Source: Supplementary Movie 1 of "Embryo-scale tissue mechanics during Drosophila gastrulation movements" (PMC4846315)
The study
The authors film whole living Drosophila embryos by multiview light-sheet microscopy (MuVi-SPIM), and use mutants, infrared laser manipulation and a computational model to ask how cells in different parts of the embryo behave during early gastrulation.

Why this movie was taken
It is part of the basic description of the embryo; no manipulation is mentioned, and the genotype is not given in the caption but is presumably wild type apart from the marker. Cell membranes are labelled, according to the paper with Gap43::mCherry (grey/white). Left: the embryo surface unrolled into a flat cylindrical projection. In the paper's projections the circumference runs vertically and covers 450°, so the dorsal side appears twice, at top and bottom; the head-to-tail axis runs horizontally. Right: a cross-section, taken at half embryo length. Both views come from the same 3D data, about 20 s apart. The clock runs from -10.40 to 17.55 min; 0 is a developmental reference point set by the authors. The white scale bar's length is not printed.

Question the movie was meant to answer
How do the shapes and positions of cells around the whole embryo change over this period, and do they differ between regions?

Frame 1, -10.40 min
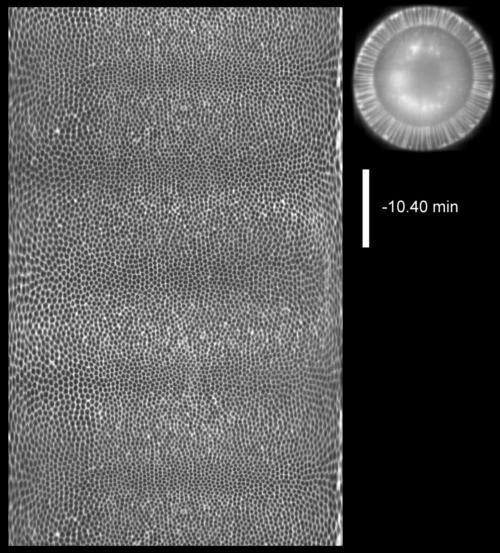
The embryo is a single sheet of roughly six thousand cells wrapped around a yolk-filled core, and it is cellularizing: membrane grows inward between the surface nuclei to turn a syncytium into an epithelium. Gap43::mCherry marks those membranes: in cross-section, tall, narrow lateral membranes radiate all the way round to a smooth inner boundary with the yolk, so the cells are already columnar. Whether their bases have sealed off from the yolk cannot be judged here.

From other work, Dorsal and its targets Twist and Snail give ventral cells their mesodermal fate, and Fog/Rho signalling then drives apical myosin to constrict and fold them inward. Because the sheet is continuous, that pull must be absorbed by lateral and dorsal neighbours. The movie asks how each region deforms, and whether cells there differ.

At present, the surface looks uniform. Small, rounded-polygonal apices tile the ventral, lateral and dorsal surface alike, with no furrow. In depth there is already a modest difference: on one side of the section the cells are roughly a fifth taller than elsewhere, so cellularization may be further along there. Cells near the poles look elongated around the circumference largely because the cylindrical projection stretches them.

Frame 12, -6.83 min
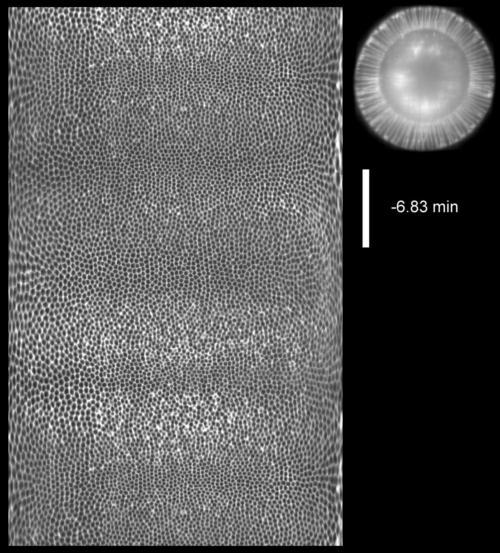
The epithelium is still being built: cells all around the embryo are getting taller as their lateral membranes extend toward the yolk. In cross-section, the outer surface holds its size while the inner boundary moves steadily inward, thickening the cell layer by about a sixth to a fifth in 3.6 min. In other studies, the late, fast phase of cellularization depends on membrane delivered by exocytosis and unfolded from apical reserves, with actomyosin at the furrow tips; none of these is resolved here.

Lengthening is similar around the section, so the side that began taller stays taller, and apices remain small and rounded, including ventrally: cells gain height without obvious apical constriction. No ventral furrow is visible, cells hardly move within the sheet, and regional mechanics have not yet diverged visibly. Gap43::mCherry brightens along one dorsolateral flank without a matching change on the other, so it probably reflects the depth sampled at the surface rather than dorsoventral patterning.

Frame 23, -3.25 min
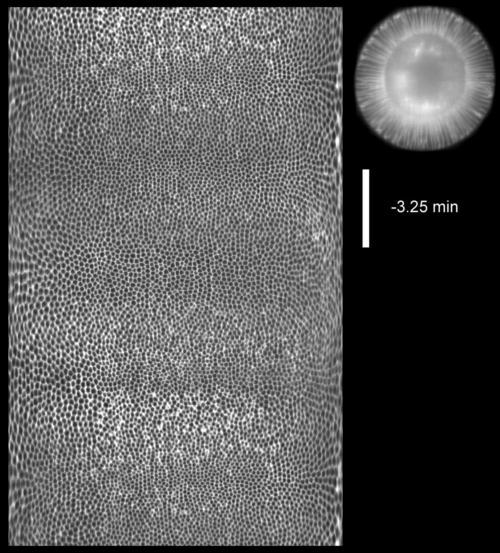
Cells around the embryo are still lengthening as cellularization proceeds. In cross-section, the epithelium's inner boundary moves further into the yolk while its outer surface hardly moves, adding roughly another 15% to cell height. The pace resembles the previous interval's, so membrane delivery probably remains active and no arrest at final depth is visible yet.

The side that started taller keeps its lead as all sides grow. In other studies ventral cells complete cellularization sooner, so this may be the ventral side, but the section's orientation is not marked.

Ventral apices stay open and comparable to their lateral neighbours, with no furrow. Myosin could already be accumulating there without having deformed the cells. Near one pole, ventrolaterally, a small patch of Gap43::mCherry gradually brightens, perhaps through local apical crowding or membrane folding, although a change in sampled depth could look the same.

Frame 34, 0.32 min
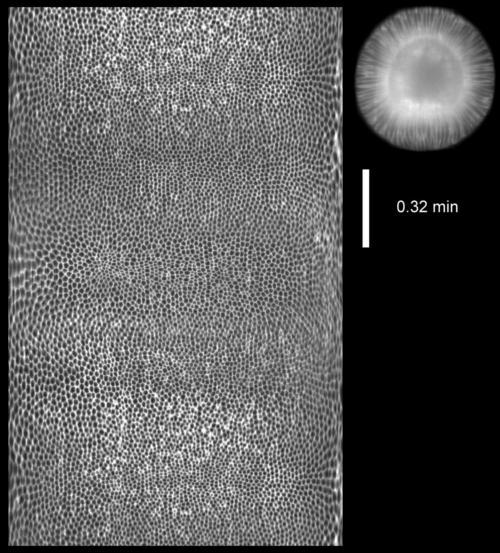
The ventral epithelium is starting to behave differently from the rest, probably as apical actomyosin begins to shorten mesodermal apices. Along the ventral midline, apices become less uniform: clusters of small, crowded cells appear, first toward one end of the midline, among neighbours that remain open, so constriction seems patchy rather than synchronous. Cells just beside the midline creep toward it throughout the interval, by a little over half a cell diameter on each side, while lateral and dorsal cells stay almost where they were. Flanking ventrolateral cells begin to lengthen around the circumference and line up in gentle arcs. This fits passive stretching toward the contracting midline, although force itself is not visible.

In cross-section, the already thicker side keeps its outer contour, while its basal border grows brighter and less sharp, which supports the earlier guess that it is ventral. Surface convergence therefore begins before the tissue bends, and no groove has formed. The inner boundary still moves inward all round, so cell lengthening overlaps this first regional change and cellularization may not be complete everywhere.

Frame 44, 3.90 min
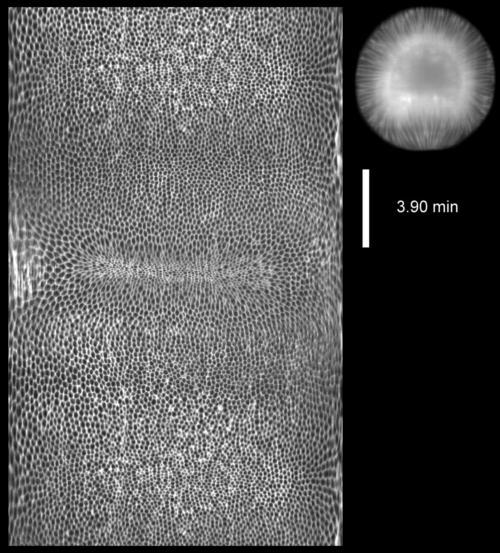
The mesoderm now constricts as a coordinated tissue. The scattered small apices of the last note spread and merge over about three minutes, first near one end of the ventral midline, then along its length, into a narrow band of crowded apices that stops short of both poles. Apical actomyosin, coupled through adherens junctions, probably drives this.

The band pulls in along its length as well as its width: tissue at each end moves toward the middle by nearly two cell diameters, and cells beyond the ends fan radially around it. In other work the contractile mesoderm acts like a string stretched between the two poles (PMC9187723). Several rows of flanking cells become clearly elongated around the circumference toward the band. Farther out, lateral cells do not follow; they stay put or drift very slightly away, so the strain at the surface is mostly local. Dorsal cells change little in outline but keep getting taller, by more than a tenth, while lateral cells almost stop.

In cross-section, the thicker side is now convincingly ventral: its cells converge apically and their bases move further into the yolk. Such lengthening is expected if narrowing cells conserve volume, but no deep groove has formed.

Near one pole, ventral membranes brighten into circumferential streaks from about 2.3 min, suggesting compression or early folding, although changed sampling depth could contribute.

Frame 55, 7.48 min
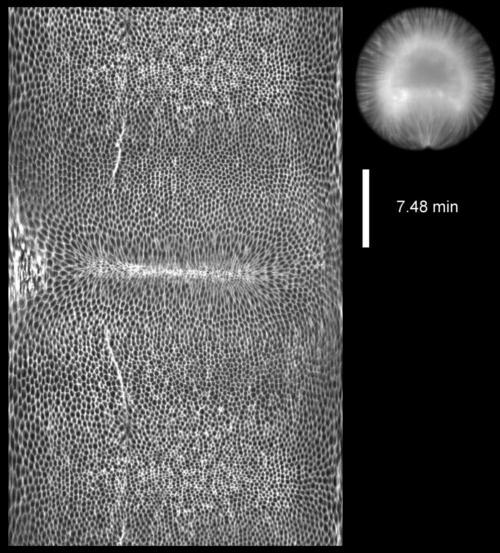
The mesoderm moves from apical constriction to folding, while the ectoderm starts a second, separate fold. Ventral apices pack into a narrower, brighter band, and from about 6 min a small notch opens at the ventral midline. In cross-section, tall ventral cells converge on it like a fan. Constricted apices on cells of conserved volume would wedge the tissue and bend it inward, though internalization has barely begun.

About a third of the way along the embryo, the cephalic furrow forms as paired lateral lines, faint on both flanks by about 4.5 min and sharp within two more minutes. It does not reach the ventral midline; dorsally, a fainter line and reoriented cells continue it across the back. This identifies the nearer pole as anterior. In other studies, cells where Eve and Buttonhead overlap start this furrow by shortening along their height (PMC12527948); here that shortening is unresolved.

Flanking cells stretch a little further toward the mesoderm, and the band's posterior end is still drawn headward. Lateral cells have hardly shifted ventrally, and dorsal cells change little in outline while becoming slightly taller. The anterior ventral patch becomes more crumpled, probably through local folding.

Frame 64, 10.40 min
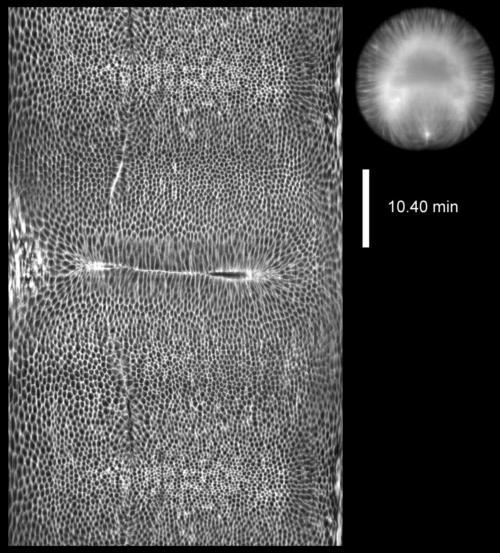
The mesoderm is now being internalized rapidly, and the whole lateral ectoderm starts to move with it. A slit opens at the ventral midline from about 8.4 min, first in the anterior half, then runs posteriorly. By about 10 min its middle has narrowed to a seam, leaving an anterior remnant and a wider posterior opening. In cross-section, the bright apical focus moves inward, the notch nearly closes, and mesodermal cells curve around the focus as a rounded mass.

Cells a quarter of the circumference away, which until about 7 min had not followed the mesoderm, accelerate ventrally on both flanks as the slit opens. By 10.4 min they move at about half a cell diameter per minute, nearly as fast as cells beside the seam. The two flanks part at the dorsal midline, so dorsal tissue begins to widen. Cells beside the seam remain strongly stretched, as if still pulled. In other studies the lateral ectoderm shortens and moves ventrally even without mesoderm invagination (PMC8896829), so it may also help push; this movie alone cannot separate the two.

The cephalic furrow deepens: dorsolaterally on one flank, its line becomes a dark groove with neighbouring cells turning into it. Dorsal cells near the posterior pole also begin to look distorted, perhaps early posterior midgut movement, though projection stretching there makes this uncertain.

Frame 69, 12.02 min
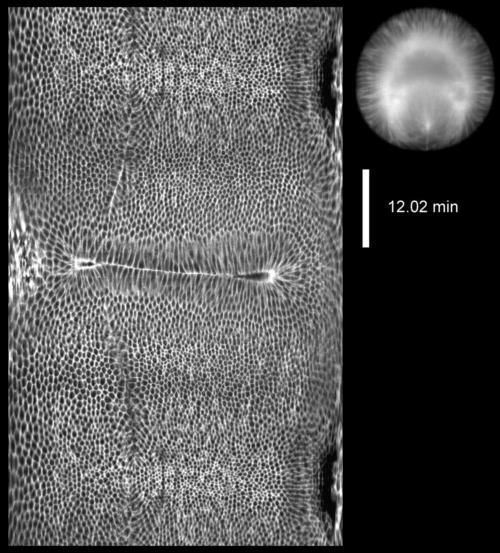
The posterior dorsal epithelium now sinks inward as a third event, probably posterior midgut invagination. From about 11 min a dark hollow opens beside the posterior pole and enlarges quickly, supporting the earlier tentative reading. Dorsal tissue ahead of it moves headward, while tissue behind the cephalic furrow shifts slightly tailward, so the dorsal trunk shortens along the axis. Cells at the hollow's rim look drawn out toward it; the primordium may pull on them, but cells tilting as they turn in would look similar.

The mesoderm keeps internalizing. In cross-section, the bright apical focus moves deeper, leaving a thin midline seam where the flanks meet. Bending spreads to both ends: a small slit opens anteriorly, while the posterior opening shifts toward the tail as the seam closes behind it. Late recruitment of terminal cells or early germband extension could explain this lengthening.

Lateral ectoderm reaches its fastest ventral movement, about half a cell diameter per minute, and now keeps up with the cells beside the seam, which remain stretched without visible recoil. The dorsal midline region widens further as the flanks draw away.

The cephalic furrow broadens dorsolaterally as neighbours turn in. Well behind its dorsal part, a separate faint transverse line darkens across the back, possibly the anterior dorsal fold.

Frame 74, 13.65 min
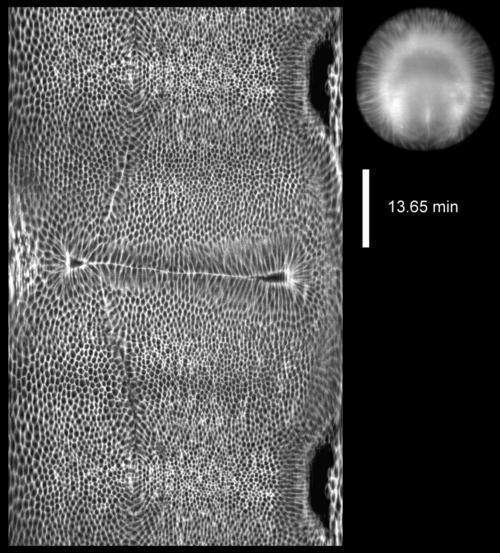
Two movements now reshape the embryo together: the posterior midgut primordium keeps sinking and shifting anteriorly along the dorsal side, while the ventral seam lengthens. The dorsal hollow widens steadily and its near rim advances toward the head. Rounded outlines at its polar edge may be pole cells. The seam's posterior opening moves tailward and the anterior one headward, with little growth of either slit. Tailward ventral motion alongside headward dorsal motion suits early germband extension, but cell rearrangement is not resolved, and recruitment of terminal cells could also lengthen the seam.

At mid-length the mesoderm is inside: in cross-section its apical focus moves deeper and draws into a short line, probably apposed apical surfaces. Flanking ectoderm stays stretched, most strongly posteriorly, perhaps easing anteriorly. Lateral ectoderm keeps sliding ventrally although the seam is closed, and the back pays for it: the dorsal fifth of the circumference widens by about 6% in 1.6 min while the dorsal trunk shortens along the axis by about 5%.

The cephalic furrow lengthens on one flank and, on the other, tightens from a broad groove into a narrower cleft as neighbours turn in. The separate dorsal line behind it has stopped deepening, so calling it the anterior dorsal fold remains tentative.

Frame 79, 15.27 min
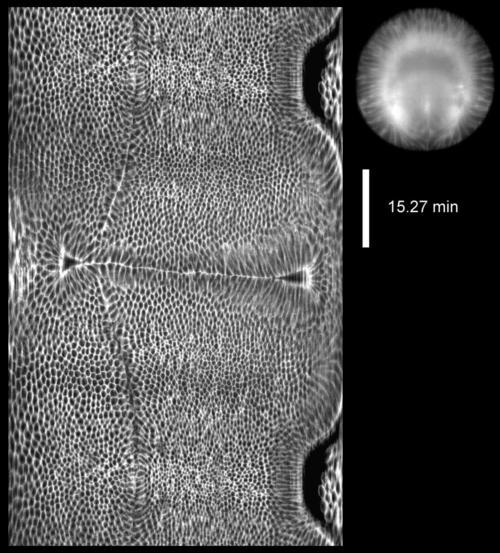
Tailward ventral motion and headward dorsal motion continue together, strengthening the case for early germband extension. The posterior end of the ventral opening moves steadily toward the tail, while the dorsal hollow reaches its widest and its near rim shifts slightly headward. Posterior lateral cells lie in oblique arcs around the tail, as expected if the tissue turns there. Intercalation, known from other work to drive extension, still cannot be followed cell by cell.

Flanking ectoderm relaxes in sequence: cells beside the mid-length seam become shorter and rounder, whereas strong stretch now concentrates around the posterior opening. Lateral cells behind them now move ventrally faster than the seam cells, so the flank is being shortened around the circumference from its dorsal side. Tension has probably dropped where the mesoderm is already inside, though rearrangement could also restore shape. In cross-section, the apical focus sits deeper, and the dorsal and lateral layer has begun to thin as tissue spreads; the dorsal side keeps widening.

Rounded cells at the hollow's polar edge emerge as a distinct cluster, supporting pole cells carried with the midgut primordium.

The cephalic furrow reaches closer to the ventral seam on both flanks. The faint dorsal line behind it fades, so it was a shallow, transient crease rather than a maintained fold, unless sampling depth hides it.

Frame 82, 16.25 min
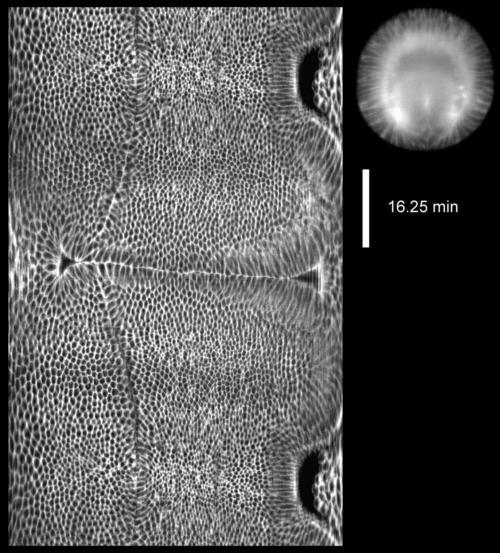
The extending tissue now carries the posterior midgut primordium forward as a unit. The near rim of the dorsal hollow and the pole-cell cluster shift headward together by similar steps, while the visible opening becomes shorter around the circumference. The earlier widening has therefore given way to translation and partial closure, probably as more pole cells move over the tail onto the dorsal side. Cells at the rim still look elongated head-to-tail, but tissue ahead of it is being crowded along the axis as the rim advances.

The ventral seam keeps closing tailward: its posterior slit moves right to the tail at a steady pace, still flanked by stretched ectoderm. The anterior slit barely shifts and stays open, so tailward flow now dominates. At mid-length the internalized mesoderm is still travelling inward, more slowly than before: its apical focus becomes more compact and moves deeper, followed by lateral ectoderm sliding ventrally and dorsal tissue widening.

A faint transverse line appears dorsally, well behind both the cephalic furrow and the earlier faded crease. It could be an early posterior dorsal fold, but it is too weak to be sure.

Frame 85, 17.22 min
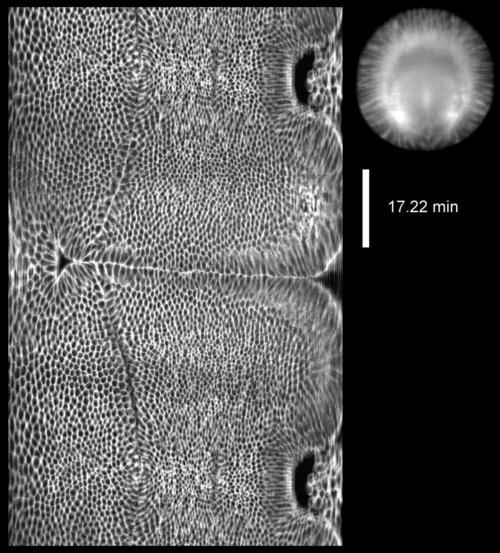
The germband keeps flowing around the tail, carrying the posterior midgut primordium headward. The hollow's near rim and the pole cells advance together again, the pole cells slightly farther, so the opening narrows along the head-to-tail axis. Ventrally, the seam's posterior slit moves steadily tailward until its far end runs off the projected surface; the furrow is therefore passing around the pole, and its final closure cannot be seen here. At mid-length the mesoderm's apical focus sinks a little deeper, and the dorsal layer opposite it is thinning as the flanks keep drawing ventrally.

On one posterior lateral flank, between tailward ventral and headward dorsal tissue, a patch of membrane progressively brightens and becomes crumpled. Local compression or buckling where the flow turns could cause this, but the other flank shows no equal patch, so sampling depth may contribute.

The dorsal transverse line sharpens, making an incipient dorsal fold more plausible. It lies roughly midway between cephalic furrow and hollow, just where headward-moving tissue runs up against nearly stationary tissue ahead of it, so axial compression may contribute. Being the second dorsal crease, behind the faded one, it could be the posterior dorsal fold, but position alone does not settle that.

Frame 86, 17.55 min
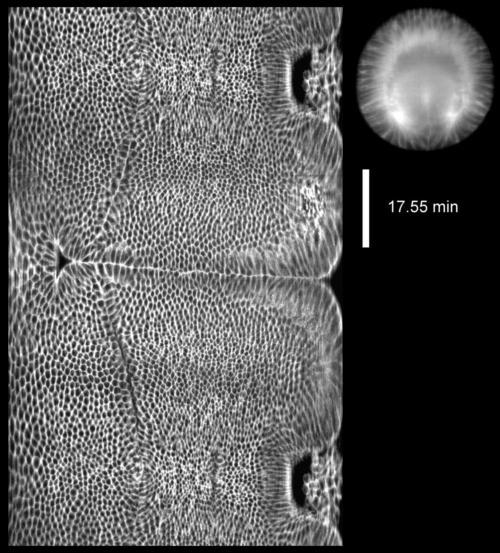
Germband flow simply continues over these last 20 s. The hollow's near rim and the pole cells move headward by about the same small step, so the midgut primordium is mainly being carried along. The ventral slit shrinks to a notch at the tail as ectodermal flanks meet. At mid-length the internalized mesoderm is essentially unchanged over so short a step.

The dorsal transverse line darkens again, so a shallow dorsal fold is now likely, perhaps buckling as tissue is pushed headward, although genetically positioned folds form here in other studies. The crumpled posterior lateral patch persists on one flank, its cause unresolved.

Across the movie, one sheet diverges by region: mesoderm constricts and folds in; its flanks stretch and later partly relax at mid-length; lateral ectoderm, still while the mesoderm constricts, slides ventrally almost as a block from about 8 min, by some four cell diameters; and dorsal tissue, after growing tallest of the ectoderm, widens by more than a quarter around the circumference while shortening along the axis and thinning. Local constriction is thus followed by an embryo-wide flow. Whether the flanks are pulled or help push cannot be told, since tension was never measured here.

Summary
A surface-uniform epithelium turns into a set of regions that fold, stretch or flow. From -10.40 to about 0 min, cells all around the embryo lengthen toward the yolk as cellularization proceeds, keeping small, rounded apices; ventral cells are already the tallest. Ventral cells diverge by 0.32 min: apices constrict in patches, merge by 3.90 min into a band that also shortens from its ends, and fold from about 6 min. Internalization speeds up from 8.4 min, the midline seals to a seam, and at mid-length the mesoderm is inside by about 13.65 min but keeps sinking to the end. Apical actomyosin is the probable engine of constriction, known from other work. As the fast phase starts, the whole lateral ectoderm slides ventrally on both flanks and dorsal tissue spreads. The cephalic furrow forms from about 4.5 min. The posterior midgut primordium sinks dorsally from about 11 min and is then carried headward with the pole cells while the ventral opening travels tailward, consistent with early germband extension. Two faint dorsal creases appear in turn: one fades by about 15 min, the second, farther back, sharpens from about 16 min.

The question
The movie answers it largely for movement and partly for cell shape. Apices look alike at -10.40 min. Until about 7 min only cells within a few rows of the mesoderm move and stretch; lateral cells stay put. From about 8 min lateral cells travel ventrally at up to half a cell diameter per minute, some four cell diameters in all, changing shape far less than the flanking rows. Dorsal tissue fills the vacated surface: around the dorsal midline it widens by more than a quarter by 17.55 min, while the dorsal trunk shortens along the axis, squeezed between cephalic furrow and midgut. In section, the dorsal layer loses about a fifth of its height after about 8.5 min, and the lateral layer thins somewhat less. Strain is thus local during constriction and embryo-wide during internalization. How much of the dorsal change is cell shape and how much rearrangement needs cell-by-cell tracking; stiffness needs manipulation.

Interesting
Lateral ectoderm starts moving only when the slit opens, then keeps sliding after the mid-length seam has closed, outpacing the seam cells while these recover rounder shapes. Mesoderm may pull it, or it may push: in other studies lateral ectoderm shortens and moves ventrally even without mesoderm invagination (PMC8896829). The motion is certain, its cause is not. Holding the lateral tissue in place, tracking it in embryos lacking mesoderm, and laser cuts at matched times would separate these.

One posterior lateral flank develops a bright, crumpled patch by 17.22 min, between tailward and headward flow. Opposing flows may buckle the tissue, although sampling depth could contribute; confidence is low. Resectioning the three-dimensional data, checking more embryos, and blocking midgut invagination would test it.

The second dorsal crease sharpens by 17.55 min exactly where headward-moving tissue meets nearly stationary tissue, whereas the first, nearer the cephalic furrow, fades. They could be genetically positioned folds, since dorsal folding is attributed to shifts of cell polarity (PMC8675927), passive buckling, or both. Shallow creases are clear, their origin unknown. Cauterizing dorsal tissue between crease and midgut to block the push, while imaging junctions and myosin, would distinguish them.

